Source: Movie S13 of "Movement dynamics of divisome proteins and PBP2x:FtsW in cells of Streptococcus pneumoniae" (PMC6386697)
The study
The authors tag division and cell wall (peptidoglycan) synthesis proteins in the ovoid bacterium S. pneumoniae, strain D39 without capsule, and film how they behave in live dividing cells.

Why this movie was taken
It is one of a set comparing several proteins with the ring protein FtsZ. Here the protein is DivIVA, which binds negatively curved membrane and helps determine cell shape (strain IU9167, fluorescent fusion expressed from its native locus; exact tag not given in the text available). Live cells on an agarose pad were imaged by TIRF microscopy, which lights only a slice about 100-150 nm thick. Single panel, greyscale: white is the fluorescent signal; cell outlines are not shown. Printed clock 0 to 180 s, 181 frames, so about 1 s apart. A scale bar is drawn but its length is not stated in the text available.

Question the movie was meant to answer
Where is DivIVA in the cells, and does its signal move or change over three minutes?

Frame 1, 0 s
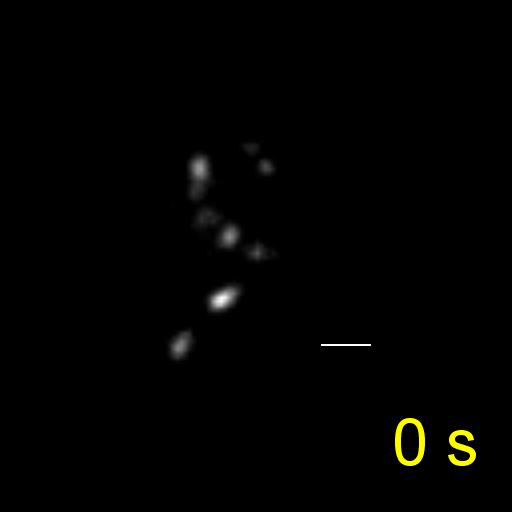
DivIVA is a membrane-associated scaffold in the pneumococcus, an ovoid bacterium that divides across midcell. There, FtsZ filaments organise the division ring, and the wall enzymes build both the septum and the adjacent side wall. From other work, DivIVA sits at midcell and at the poles in this species, and cells without it are shorter and rounder (PMC3983041). DivIVA proteins self-assemble and favour membrane that is concave as seen from the cytoplasm, sharpest where a closing septum meets the side wall and gentler at the poles (PMC8872289), although affinity for particular lipids may contribute (PMC8348161). It therefore collects at division sites and can remain at the new poles they become. FtsZ filaments treadmill, adding subunits at one end and losing them at the other; the movie asks whether DivIVA moves in a comparable way or stays anchored.

At the start, DivIVA is already gathered into about eight discrete patches. The strongest is elongated, and another strong patch adjoins a fainter one, probably marking septa or poles of neighbouring cells; without outlines I cannot assign them. The space between them is cut off to pure black, so weak DivIVA there could be hidden. Unequal brightness could mean different amounts of DivIVA, or membrane lying at different distances from the glass in this thin TIRF slice. One frame cannot reveal motion or turnover.

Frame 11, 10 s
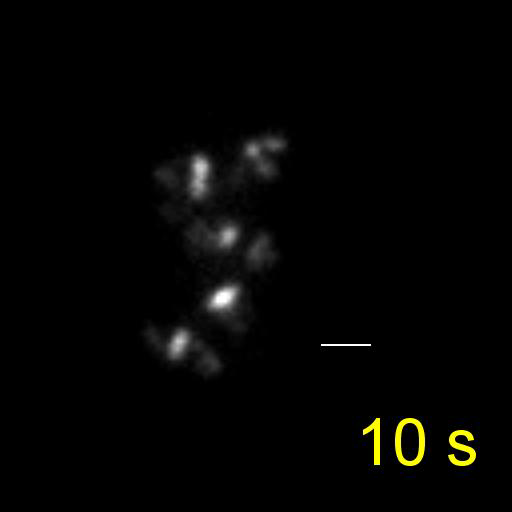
DivIVA appears to exist in two states here: a persistent assembly that holds its position, and a weaker population that rearranges within seconds. The strong patches, probably septal or polar scaffolds, keep their places and orientations throughout these 10 s, with no steady travel in any direction that would resemble FtsZ treadmilling. The fainter signal behaves differently. Beside the strongest patch it appears and vanishes from one second to the next, and the weaker patches change outline just as quickly. That is too erratic for wall growth, and probably reflects small DivIVA assemblies diffusing along the membrane or moving in and out of the TIRF slice.

By 10 s, dim signal also flanks several strong patches, so the dark gaps at the start did not mean DivIVA was absent there. Because this haze rises around several cells together, a slight change in focus or illumination could explain it better than new recruitment. Exchange between the two populations cannot be judged from brightness alone.

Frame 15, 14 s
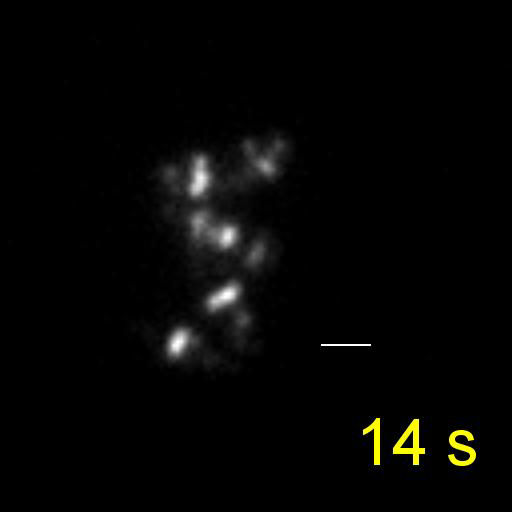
DivIVA's mobile fraction rearranges independently at each site, while most dense scaffolds stay anchored. Beside the lowest strong patch, a dim cluster contracts to a compact spot and is gone within two seconds, with only a trace returning by 14 s. Meanwhile a new cluster condenses next to the central patch, and faint signal gathers beside the strongest one. These opposite, local changes fit small DivIVA assemblies diffusing along the membrane, or through the thin TIRF slice. They ride on a haze that is still rising around all the cells together, which is probably a shared change in image background and not recruitment.

In the uppermost group of three weak foci, the brightest position switches from one focus to another without a spot visibly travelling between them, so this is not evidence of treadmilling. The strong bars keep their place and tilt. Brightness within them redistributes slightly, perhaps through local subunit rearrangement, but flicker could explain that.

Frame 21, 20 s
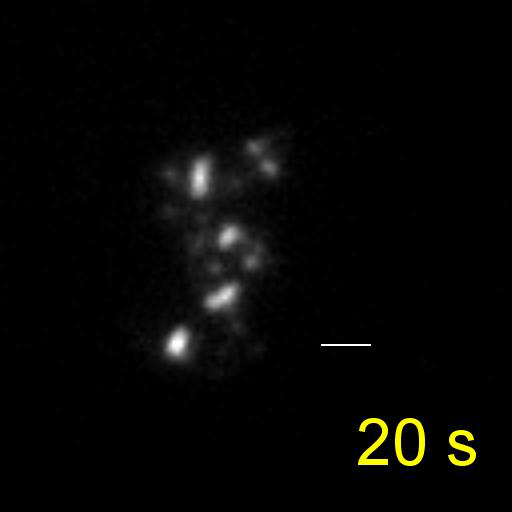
DivIVA's small assemblies are proving short-lived, lasting one to a few seconds beside scaffolds that keep their places. The cluster that had gathered next to the central patch largely disperses within a second of 14 s, and only faint, changing signal follows it. A compact satellite then forms beside the lowest scaffold at 18-19 s and is gone by 20 s. None travels a clear path, so brief membrane encounters or diffusion through the TIRF slice fit better than treadmilling.

The weak foci in the uppermost group may not be independent: they merge into a short bar at 17 s and separate into two foci again. This probably reflects a single sparsely filled band whose DivIVA shifts along it, though fast diffusion between separate sites would look similar.

The strong upper bar dims at 16-17 s as a cluster on its outer flank strengthens, then recovers as that cluster fades. Exchange between them is possible, but total DivIVA at each site cannot be measured from this flicker.

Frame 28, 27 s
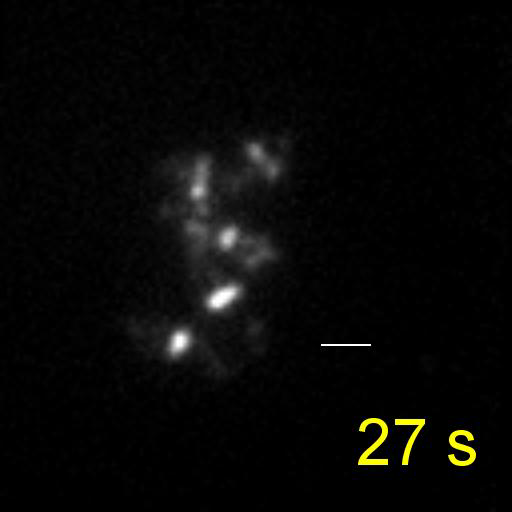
DivIVA is loosening at the strong upper bar, so a strong patch there is less permanent than I suggested when I treated nearly all of them as anchored scaffolds. The dense bar shortens and weakens by 22 s, is dim with a side extension at 24 s, and by 26-27 s is a thin, uneven band with one brighter focus near its lower end. The band's axis stays put, so DivIVA probably redistributes or leaves a fixed membrane site. The two lowest scaffolds stay bright and in place, which argues against general bleaching or defocus, though local membrane movement out of the TIRF slice remains possible.

Below this bar, beside the central patch, weak foci gather roughly along the bar's own line by 24-26 s. They could contain DivIVA released from the bar, but no transfer can be followed. The uppermost pair joins into a bar at 24 s, separates, then is linked again at 27 s along the same axis, strengthening the case for one sparsely filled band. I see no steady travel resembling treadmilling.

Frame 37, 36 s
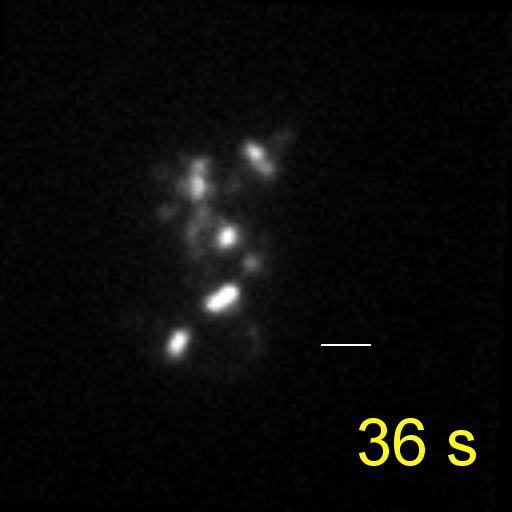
DivIVA's loss from the strong upper bar does not continue, so "loosening" now looks more like reversible rearrangement than progressive disassembly. The remaining band brightens into a compact bar by 29-30 s, then shifts between a bar and two lobes along the same axis. Set against the strongest scaffold it stays weaker than at the start, and DivIVA probably still occupies a fixed membrane site there.

The uppermost pair dims by 32 s, then fills into a brighter continuous bar by 36 s, further support for one band whose visible DivIVA content fluctuates. The loose cluster beside the central patch gathers into one small focus, as others have done before dispersing.

Below the strongest scaffold, a faint cloud shifts about, then appears as a spur on the scaffold's flank at 33 s and is gone at 34 s. DivIVA may have been captured there, but brief contact or departure from the TIRF slice fits equally well. The two lowest scaffolds keep their places, again with no treadmilling-like travel.

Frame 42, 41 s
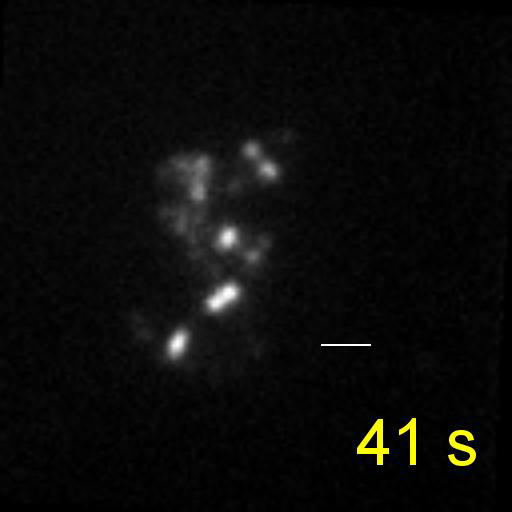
DivIVA's weaker assemblies keep breaking apart and regrouping on axes that hold, so the membrane sites seem more stable than the protein filling them. The uppermost bar splits into two lobes at 37 s, thins to a faint band at 39 s, and shows two foci again by 41 s. The neighbouring upper band, the strong bar of the first seconds, also separates into two foci, is joined for a second by a third focus toward the central patch at 39 s, then loosens into a broad cloud by 41 s. That cloud suggests weakly held DivIVA spreading over nearby membrane, though movement into the TIRF slice could look the same.

The focus beside the central patch smears and forks but is still present at 41 s, so not every small assembly disappears within a few seconds, as I implied. A satellite flanks the lowest scaffold at 37-39 s, then is lost; faint signal appears on its opposite side at 41 s, with no visible path between them. The two lowest scaffolds stay anchored, again without treadmilling-like travel.

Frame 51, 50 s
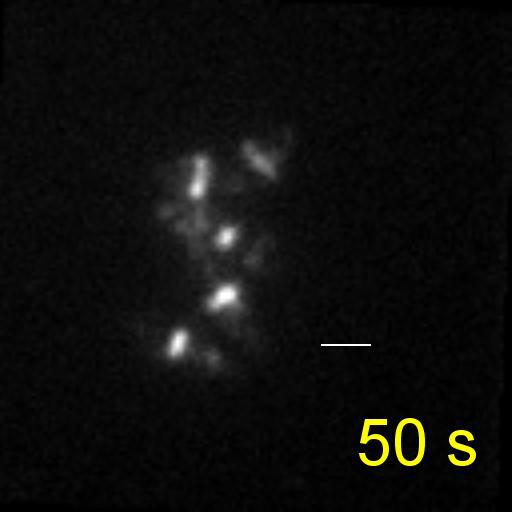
DivIVA's weak assemblies keep dispersing and re-forming at the same few places, which suggests that local membrane features set where it gathers. The focus beside the central patch is compact at 42 s, faint at 44 s, forked at 46 s, compact again at 48 s and smeared by 50 s. The persistence I credited to it at 41 s may therefore be repeated reassembly at one favoured spot.

The upper band keeps its axis while the surrounding cloud thins, then fills into a bar by 50 s. The cloud may have been recaptured, but some remains toward the central patch and no transfer can be followed. The uppermost band alternates between a bar and a blob and ends thin and diffuse.

Between the two lowest scaffolds, a faint arc at 46-47 s gives way to a compact focus that stays near one spot from 48 to 50 s, perhaps DivIVA held briefly at one cell's membrane. Both scaffolds stay put; at 50 s the strongest is brighter at one end, but a single frame could be flicker. Nothing resembles treadmilling.

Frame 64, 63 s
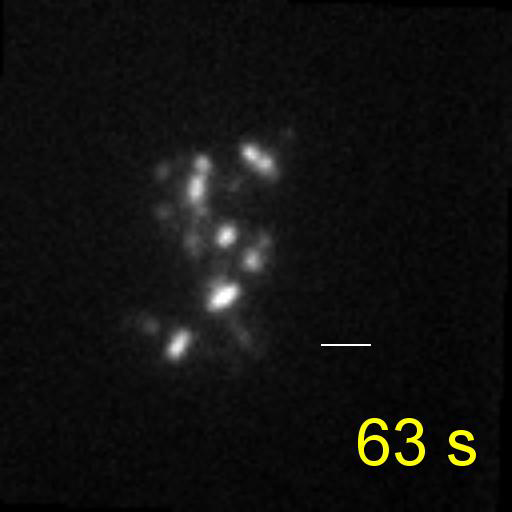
DivIVA refills the uppermost site, strengthening the case that membrane there keeps its ability to gather the protein even when sparsely occupied. The band is thin at 54-56 s, brightens first at its upper end by 58-60 s, and is a strong two-lobed bar on the same axis at 63 s, in a frame that is about a tenth brighter everywhere. The rise over several seconds is larger than that flicker, and bleaching cannot explain it; recapture of mobile DivIVA probably can, though membrane moving back into the TIRF slice remains possible. DivIVA also fills a second stretch below the upper band and in line with it at 53-57 s.

The lowest scaffold is probably a septum. Its satellite toward the strongest scaffold's side comes and goes until 56 s, then is lost, while a weak focus recurs on the opposite flank from 57 s. These positions lie roughly across the bar's axis, as the two halves of a dividing cell would. I see no DivIVA crossing between them.

Beside the central patch, a focus spreads into a short bar, fades and re-forms. The strongest scaffold's brighter end at 50 s was flicker; both scaffolds remain anchored, without treadmilling-like travel.

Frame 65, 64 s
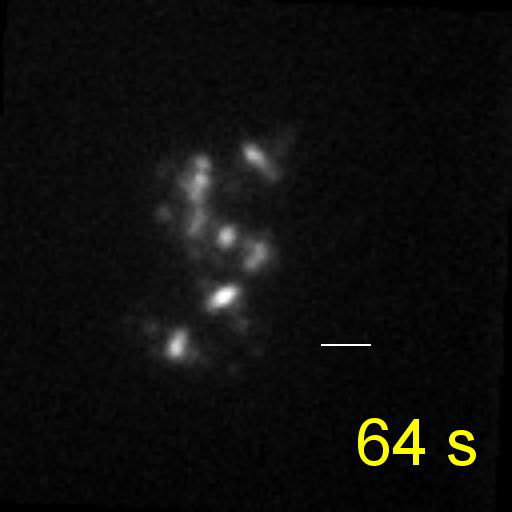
DivIVA's weakly held fraction rearranges again within a single second, while the two lowest scaffolds stay in place. Some of the apparent loss is shared: the strongest scaffold, the central patch and the uppermost bar all dim together after the unusually bright frame at 63 s, so part of it is flicker in the imaging. The uppermost bar dims more than the others, though, with its lower lobe thinning while the upper lobe remains. The axis is unchanged, consistent with a fixed membrane site whose visible DivIVA content fluctuates.

The upper band spreads into a dimmer, uneven strip, with a separate patch now below it toward the central patch. Beside the central patch, the compact focus becomes a short bar again without losing signal. The streak below the strongest scaffold becomes a faint cloud closer to it, and the weak focus flanking the lowest scaffold largely disperses. DivIVA diffusing along the membrane probably explains these changes of shape, but movement through the TIRF slice could too, and one second cannot show direction or exchange.

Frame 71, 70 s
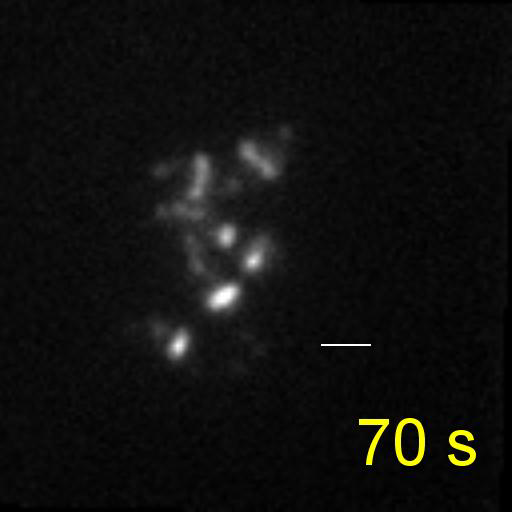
DivIVA shifts its balance between two neighbouring sites: the short bar beside the central patch becomes about half again as bright as a few seconds before 64 s, while the central patch loses nearly a fifth of its signal and does not regain it by 70 s. The strongest scaffold hardly changes, so this is not a general brightening or bleaching. The timing would suit exchange between them, but no protein is seen passing, and a small tilt of membrane in the TIRF slice could produce the same pair of changes. Within the short bar DivIVA concentrates toward the lower end from 68 s, without a travelling spot.

The upper band, after several seconds of breaking into lobes, is a thin continuous bar by 70 s, as a septum would be. Faint foci now lie on its outer flank, and a crosswise streak has replaced the separate patch below it. A second, curved streak reaches toward the strongest scaffold. These probably trace membrane, but without outlines I cannot assign them to cells.

The uppermost band regains its lower lobe on the same axis, with a faint satellite flickering off its side. Foci flanking the two lowest scaffolds still last only seconds, and those scaffolds stay anchored, again unlike treadmilling.

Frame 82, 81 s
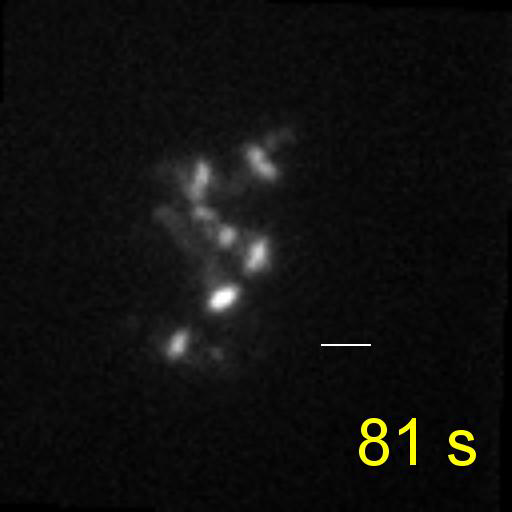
DivIVA's loose fraction keeps sampling membrane around sites that hold their positions, and it now appears on both sides of the lowest scaffold. A focus forms on the side facing the strongest scaffold's cell at 72 s and is gone by 74 s. A cluster then gathers on the opposite flank at 76-77 s and fades by 79 s, and a small focus returns on the first side at 81 s. This fits a septum between two cell halves, each holding mobile DivIVA, but no protein is seen crossing. Faint haze below the strongest scaffold at 74-77 s probably marks DivIVA spread over that cell's membrane.

Beside the central patch, the short bar splits into two lobes at 77 s, favours its lower end at 79 s and fills broadly by 81 s, so the lower-end concentration I noted at 70 s was temporary. The uppermost band varies along its fixed axis, while its satellite extends into a short arm. The upper group's loose signal regroups into a streak pointing toward the central patch, without treadmilling-like travel.

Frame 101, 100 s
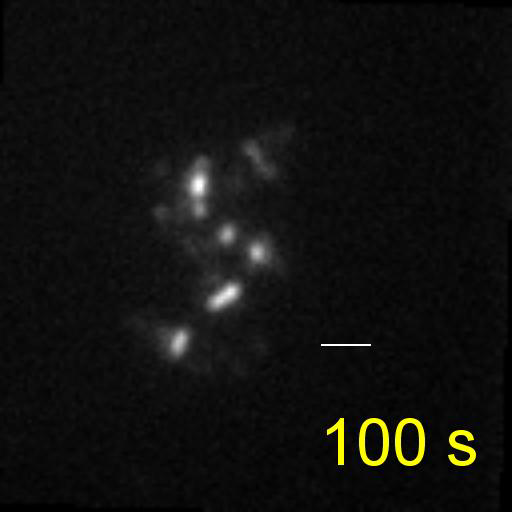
DivIVA now gathers at one site while thinning at another, so these membrane sites keep changing occupancy independently. In the upper group a second stretch fills below the upper band at 83-88 s, giving two aligned segments; both dim by 90 s, then DivIVA concentrates into a bright focus with a small one below it by 100 s. The uppermost band stays fairly full, shifting between two lobes and a compact focus, until it drops to a thin, faint strip between 97 and 100 s on the same axis. Opposite changes argue against bleaching as the cause of these, but direct transfer between the sites is unsupported.

Beside the central patch, the short bar condenses at 84 s, loosens to a dim smear by 90 s, and partly regathers by 97-100 s in the same place, as expected of reversible capture.

The satellite between the two lowest scaffolds is gone by 84 s, leaving a faint haze that probably traces DivIVA diffusing over membrane. Similar haze fans from the lowest scaffold's opposite flank by 100 s. Both scaffolds keep their places. The strongest one and the central patch dim together by about a sixth after 90 s, which slight bleaching or a shift in the TIRF slice could explain. Nothing travels as treadmilling would.

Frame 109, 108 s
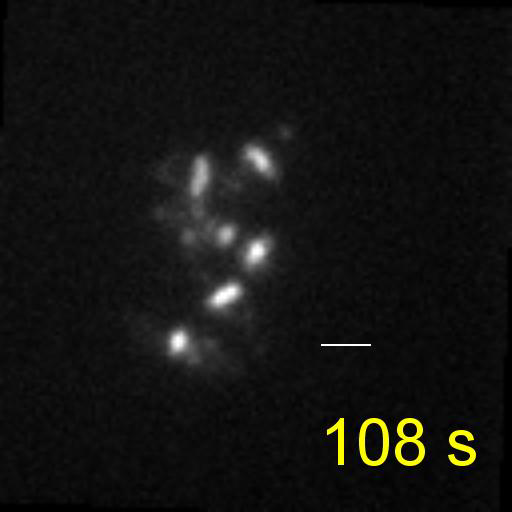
DivIVA regathers at the uppermost site, so the thinning at 100 s was again reversible. The faint strip there is already filling at 102 s and is a compact bar on the same axis by 106-108 s. Meanwhile the neighbouring upper band loses its bright focus and evens out into a thinner bar, with weak foci scattered between it and the central patch. This is the reverse of the previous interval, but with no protein seen passing between them, independent capture and release remains the simpler reading.

Beside the central patch, DivIVA splits into two lobes at 103 s, spreads at 104-105 s, then condenses into a bright bar by 106-108 s; the last frame is a little brighter everywhere. Mobile DivIVA samples both flanks of the lowest scaffold in turn: a satellite nearly as bright as the scaffold sits on the outer side at 105 s and is gone by 107 s, before a cloud strengthens on the opposite side.

That scaffold dims at 103 s and is rounder by 108 s, so its position is steadier than its content. The strongest bar stays anchored, without treadmilling-like travel.

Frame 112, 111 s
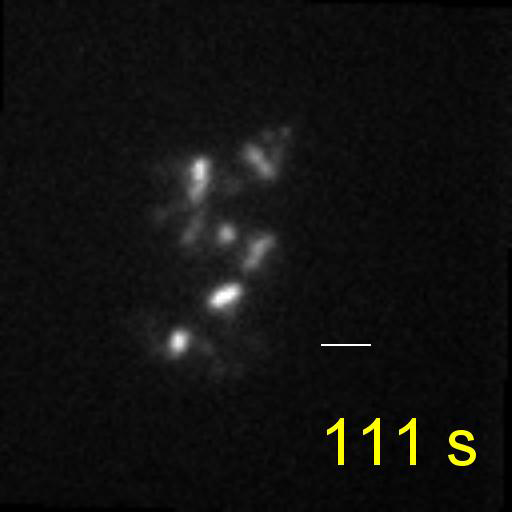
DivIVA spreads out at two sites that had just condensed, while a third fills, so a compact bar is a passing state of these weaker assemblies. Beside the central patch, the bright bar of 108 s becomes a longer, dimmer strip on the same axis by 111 s. Its drop in the first second is shared with both lowest scaffolds, so that part is probably imaging flicker, but it keeps dimming afterwards while they do not. The uppermost bar also thins, and by 111 s faint foci form a peaked outline off its outer flank. DivIVA is probably on the membrane of that cell's end, perhaps partly released from the bar, though no transfer can be followed. Meanwhile the neighbouring upper band brightens at its upper end at 109 s, against the general dimming, and remains strongest there, and the scattered foci below it line up into a short streak.

The cloud flanking the lowest scaffold spreads, sharpens into a faint arc at 110 s, and is haze again by 111 s, consistent with fast diffusion along curved membrane or through the TIRF slice. The two lowest scaffolds stay anchored, without treadmilling-like travel.

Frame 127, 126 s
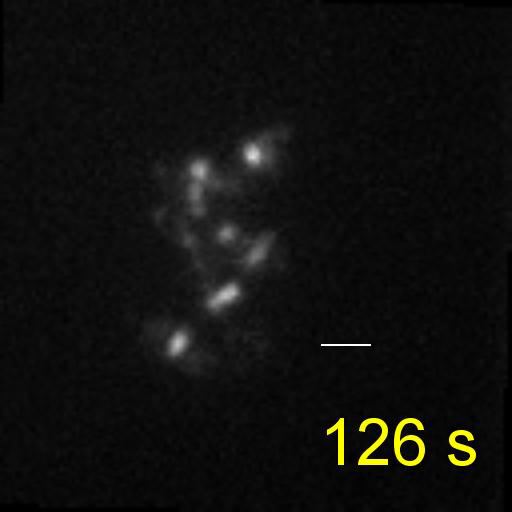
DivIVA concentrates at one end of the uppermost site instead of filling its whole band. The bar there brightens at 114-115 s, thins to a faint strip by 117-118 s, then builds from its upper end into a compact focus by 126 s. This is probably repeated capture at one favoured part of a fixed membrane site. The neighbouring upper band keeps a focus at its upper end while the rest breaks into a changing string of weak foci. By 126 s these continue as a faint curved trail toward the strongest scaffold, probably DivIVA along a cell's membrane, with no spot travelling along it.

Below the two lowest scaffolds, faint signal at 114 s briefly suggests one rounded outline, then dissolves into haze by 116 s. Averaged over the movie so far, though, this loose DivIVA fills two lobes, one extending across the axis of each scaffold, with a dimmer gap between them, as two neighbouring dividing cells would show. The strongest scaffold and the central patch both become dimmer yet keep their places. Bleaching could contribute, although the uppermost focus brightens meanwhile, so gradual DivIVA loss or a small shift in the TIRF slice is also possible. Still nothing resembles treadmilling.

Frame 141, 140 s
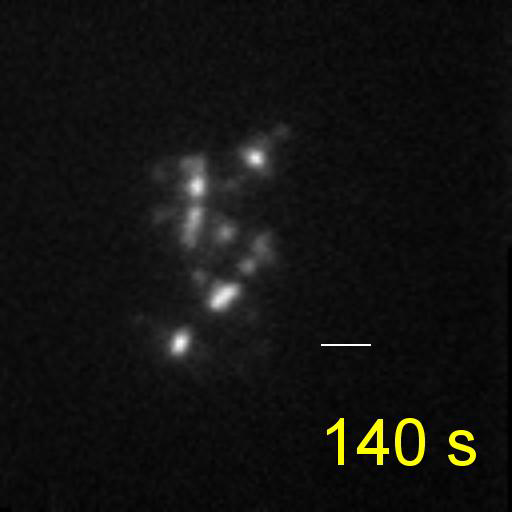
DivIVA refills the stretch below the upper band, which had come and gone before, and the pattern now fits two neighbouring septa better than one. The string of weak foci gathers into a lower segment by 130-131 s and a distinct bar at 138-140 s, roughly in line with the upper one. Averaged over the movie so far, a dip separates the two segments at the same place, and faint foci recur on either side of each: the upper segment lies between two weak foci, the lower between one weak focus and the central patch. Two cells lying side by side, each with a septum and two poles, would give this layout, so the central patch may be a pole. Each segment fills without a spot travelling along it.

The strongest scaffold partly brightens again by 138-140 s, so its earlier dimming was not simply steady loss. DivIVA at the uppermost site spreads at 135 s and regathers into a focus by 140 s; the short bar beside the central patch loosens, re-forms at 138 s, then breaks into separate foci. Around the two lowest scaffolds, a cloud and then a faint arc appear and largely fade, probably from diffusing DivIVA or movement through the TIRF slice. Both scaffolds stay anchored, without treadmilling-like travel.

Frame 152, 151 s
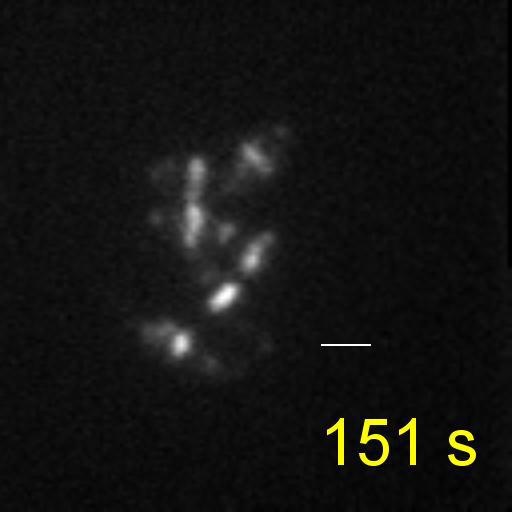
DivIVA's loose fraction spreads outward from the strongest scaffold in a back-and-forth way that looks like diffusion. A spur leaves the scaffold's flank at 142 s, a separate faint patch lies farther out at 144 s, nearer again at 146 s, and the signal is farthest and faintest by 149-151 s. It may not be the same protein each time, but it runs neither steadily nor straight, unlike treadmilling.

At the lowest scaffold, DivIVA suddenly crowds the outer flank at 151 s, having nearly cleared there at 149 s, while a faint curved trace lies on the other side, fitting mobile protein in both cell halves.

The two aligned upper segments are joined by a thin bridge in single frames, but on average a shallow dip still parts them in the same place and weak foci persist beside each, so two adjacent cells remain the better reading. The central patch has now faded to less than half its level at 40-60 s, while the two lowest scaffolds have lost only about a fifth. DivIVA has probably left that site, or its membrane has moved away from the glass; bleaching alone would not single it out. DivIVA at the uppermost site re-spreads from a focus into a bar, and the short bar condenses at 144-146 s, then loosens again. Both lowest scaffolds stay anchored.

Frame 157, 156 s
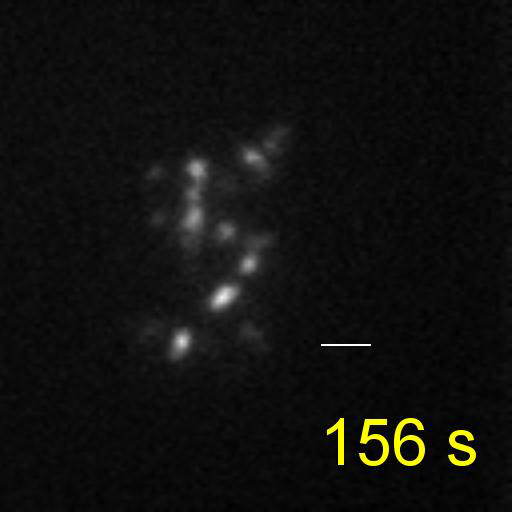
DivIVA's loose fraction clears from the lowest scaffold's outer flank almost as fast as it had crowded there. Most is gone within one second, far too quick for wall growth or septum remodelling and in line with diffusion or movement through the TIRF slice. At 154 s small foci sit on both sides of that scaffold at once, then nearly vanish by 155 s, again fitting mobile protein in two cell halves, while haze shifts irregularly below the strongest scaffold.

The two aligned upper segments form a nearly continuous strip from 152 s and break into three foci by 156 s. Single frames therefore blur the boundary between them, yet averaged over these seconds DivIVA is still brightest in two stretches with a shallow dip between, and weak foci still recur beside each. Two neighbouring septa remain more likely than one, with their DivIVA changing independently.

DivIVA in the short bar next to the strongest scaffold condenses toward its lower end. The uppermost bar broadens, then shrinks to a focus as its satellite extends, without traceable transfer. Both lowest scaffolds stay anchored.

